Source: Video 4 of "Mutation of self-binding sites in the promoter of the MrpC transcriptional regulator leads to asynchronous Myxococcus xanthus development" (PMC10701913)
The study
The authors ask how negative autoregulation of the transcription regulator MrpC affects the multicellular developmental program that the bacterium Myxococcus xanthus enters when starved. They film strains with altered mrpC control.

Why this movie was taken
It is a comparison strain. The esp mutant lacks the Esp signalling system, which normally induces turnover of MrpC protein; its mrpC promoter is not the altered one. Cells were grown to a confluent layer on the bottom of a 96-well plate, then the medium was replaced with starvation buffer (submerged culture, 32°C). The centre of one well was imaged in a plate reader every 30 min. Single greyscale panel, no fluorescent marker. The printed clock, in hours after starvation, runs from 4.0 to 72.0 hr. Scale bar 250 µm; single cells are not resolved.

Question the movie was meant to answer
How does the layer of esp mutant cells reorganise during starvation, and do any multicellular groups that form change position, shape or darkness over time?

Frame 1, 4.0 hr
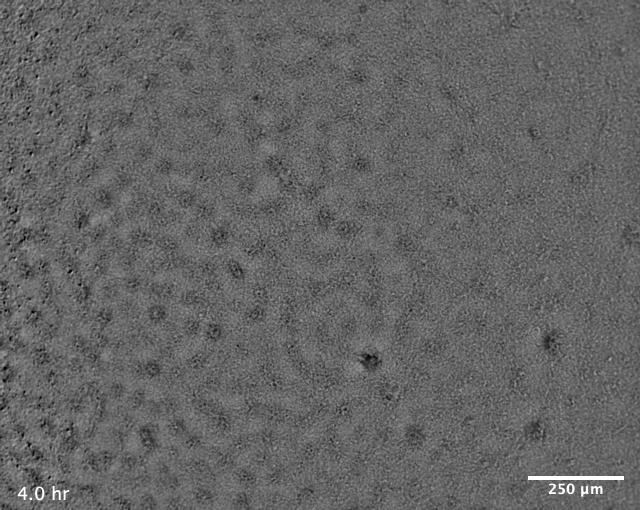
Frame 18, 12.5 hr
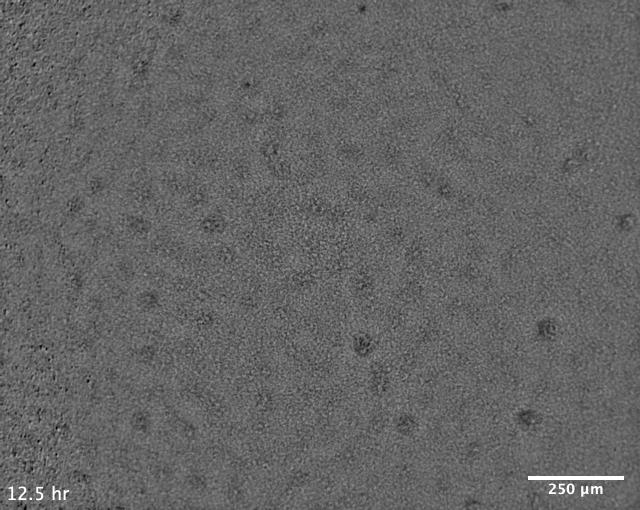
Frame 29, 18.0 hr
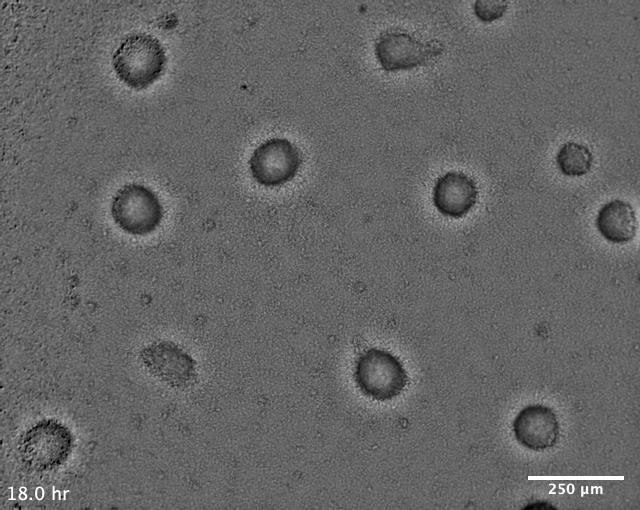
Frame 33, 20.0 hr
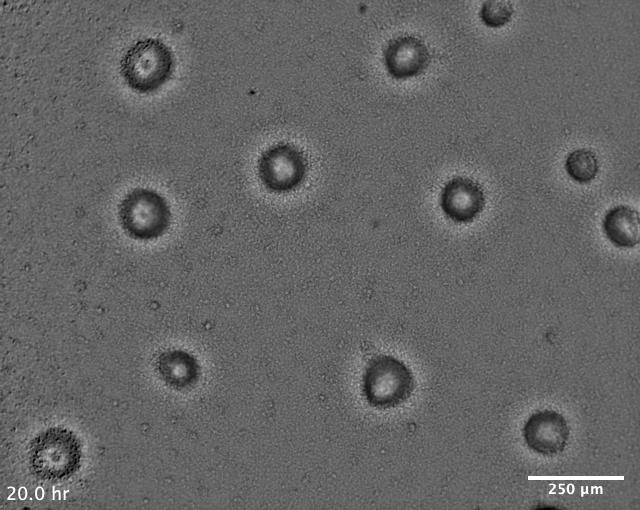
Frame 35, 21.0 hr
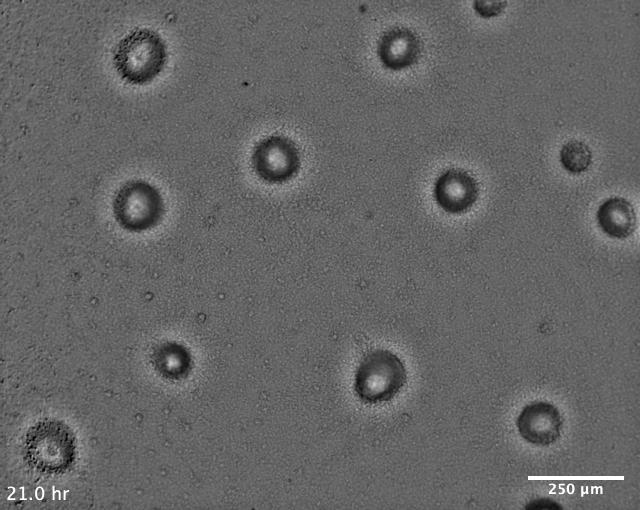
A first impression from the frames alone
Elongated grainy streaks, rather than compact dark patches, seem to mark where mounds will form. Seen: at 13.5 hr, and faintly at 9.5-12.5 hr for the central site, several future mound sites carry elongated, grainy streaks, while several compact round dark patches nearby fail. By 15.5 hr the streak sites are lumpy clusters and by 17.5 hr discs. The notes say early darkness did not predict success; texture and elongation may. Inference: a streak may be a moving stream or a jam of aligned cells that keeps feeding a site, whereas a round patch may be a static thickening. At least one mound grew where compact patches clustered, so this is not a strict rule.

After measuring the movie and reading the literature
Grain and darkness, not streaks, precede mounds
In one filmed well of starving mutant bacteria, 8 of 9 measured mound sites were already unusually grainy and dark half an hour to an hour before mounds took shape, but streak-shaped patches were no likelier than round ones to become mounds until mounds were already assembling.

When Myxococcus xanthus starves, a flat layer of cells gathers into mounds. The first reader suggested that in the esp mutant grainy streaks, rather than compact dark patches, mark where mounds arise, perhaps because a streak is a stream or jam of cells.

The shape half fails. Of dark areas more than twice as long as wide, only 1 of 14 at 9.5 h and 3 of 12 at 13.5 h lie in later mounds, similar to round ones (13 of 68, 9 of 61). Elongation becomes informative only at 14.0 h (6 of 11 against 7 of 62), when clumps are assembling. The filter control separates synthetic streaks from discs with AUC 0.77, so a weak effect could be missed. By eye, streaks are real at the central and right-of-centre sites, but the left mound begins as two patches that fuse and others begin compact. The central site becomes a streak only at 12.5-13.5 h.

The grain half holds, with limits. Grain is in the field's top quartile at 6 of 9 measured mound sites at 9.5 h, 7 of 9 at 12.0 h and 8 of 9 at 13.0-13.5 h. It is not specific: of the nine grainiest spots, two become mounds at 12.0 h and five at 13.5 h. It does not significantly beat darkness for patches, adds nothing among the darkest 80, and one mound lacks it throughout. At site level it survives a darkness correction from 12.0 h. Grain also rises at mound sites near onset in three other strains, one well each (7/7, 5/7, 10/13).

Darkness is not irrelevant. The most conspicuous spots mostly fail (1 of 12 at 5.5 h), yet mound-sized areas of mild darkness include 8 of 9 sites from 4.5 h. Against reading this as a prediction, only 2 of the 9 darkest areas at 4.5 h become mounds (p=0.18), masking faint patches removes the signal, and Videos 1 and 3 lack it.

Nothing shows moving streams: the pattern stays in place for nine hours. Traffic within 30 minutes, cell alignment, and what the grain physically is are untested; they need cell tracking and replicate esp wells.

The source paper's four figures and supplement text do not analyse precursor sites; for esp it reports skipped mobility and early darkening. The nearest paper, PMC12368150, found with tracked cells on agar that streams do not predict aggregate sites. What remains new is a small parallel negative in one submerged mutant well. I infer that most streaks are young, irregular aggregates.

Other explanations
1) Streak = moving stream or jam of aligned cells feeding the site (the reader's): about 10%. Against: no prediction by elongation; the pattern stays in place (correlation 0.77-0.92 over 4.5-13.5 h); patches at mound sites change less, not more, between frames (decorrelation AUC 0.21-0.39, partly because they have more contrast). Untested: traffic within 30 min, and cell alignment.
2) Grain is only a by-product of darkness/contrast: about 35%. For: no significant gain over darkness for patches in this movie, none among the 80 darkest. Against: site-level residual p 0.004-0.015; grain beats darkness in single frames of Video 1 (difference interval 0.03 to 0.18) and Video 2 (0.01 to 0.29).
3) An early uneven layer biases where mounds form in this well: about 40%. For: 8/9 sites top-quartile from 4.5 h. Against: only 2 of the 9 darkest areas at 4.5 h become mounds (p=0.18); masking faint patches abolishes it; absent in Videos 1 and 3.
4) Focus, meniscus or registration artefact: about 10%. Against: survives ring and shifted-constellation nulls.
The rivals are not mutually exclusive.

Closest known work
Nearest: PMC12368150 (opened; Sci Rep 2025): streams are not preferentially distributed around 50 nascent aggregates per condition, and no feature of nearby streams predicts where an aggregate starts. Same: elongated structures do not predict sites. Differs: agar spots, DK1622 and motility mutants, tracked cells at 1 min. Left as new here: only the same negative in one submerged esp well, plus a grain/darkness measure at 9 sites.
PMC11754464 (opened): polarity fluctuations at topological defects trigger cell layers; cell-scale mechanism, untestable here.
PMC11496945 (opened): strings, droplets, layered mounds and streams that merge or round up; similar shapes, no site prediction.
PMC10654071 (abstract only): smaller initial aggregates more often disperse.
PMC13484084 (short record only): MrpC control in todK; nothing on precursor texture.

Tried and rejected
Elongation by moments, by aspect ratio of connected areas and by oriented filters: no prediction before 14.0 h. Structure-tensor alignment at mound sites: AUC about 0.35-0.6 in the esp movie. Crowding of patches within 45 px: 0.34-0.55 at f12-f21. Frame-to-frame decorrelation: lower at mound sites. Early darkness as a general rule: absent in Videos 1 and 3. Patch-free background darkness: not raised. Grain as better than darkness in the esp movie: not significant. Grain peaks as specific markers in Videos 1 and 3: not above chance at onset (1/7, p 0.32; 3/13, p 0.16). One script failed on syntax, rerun as a check.

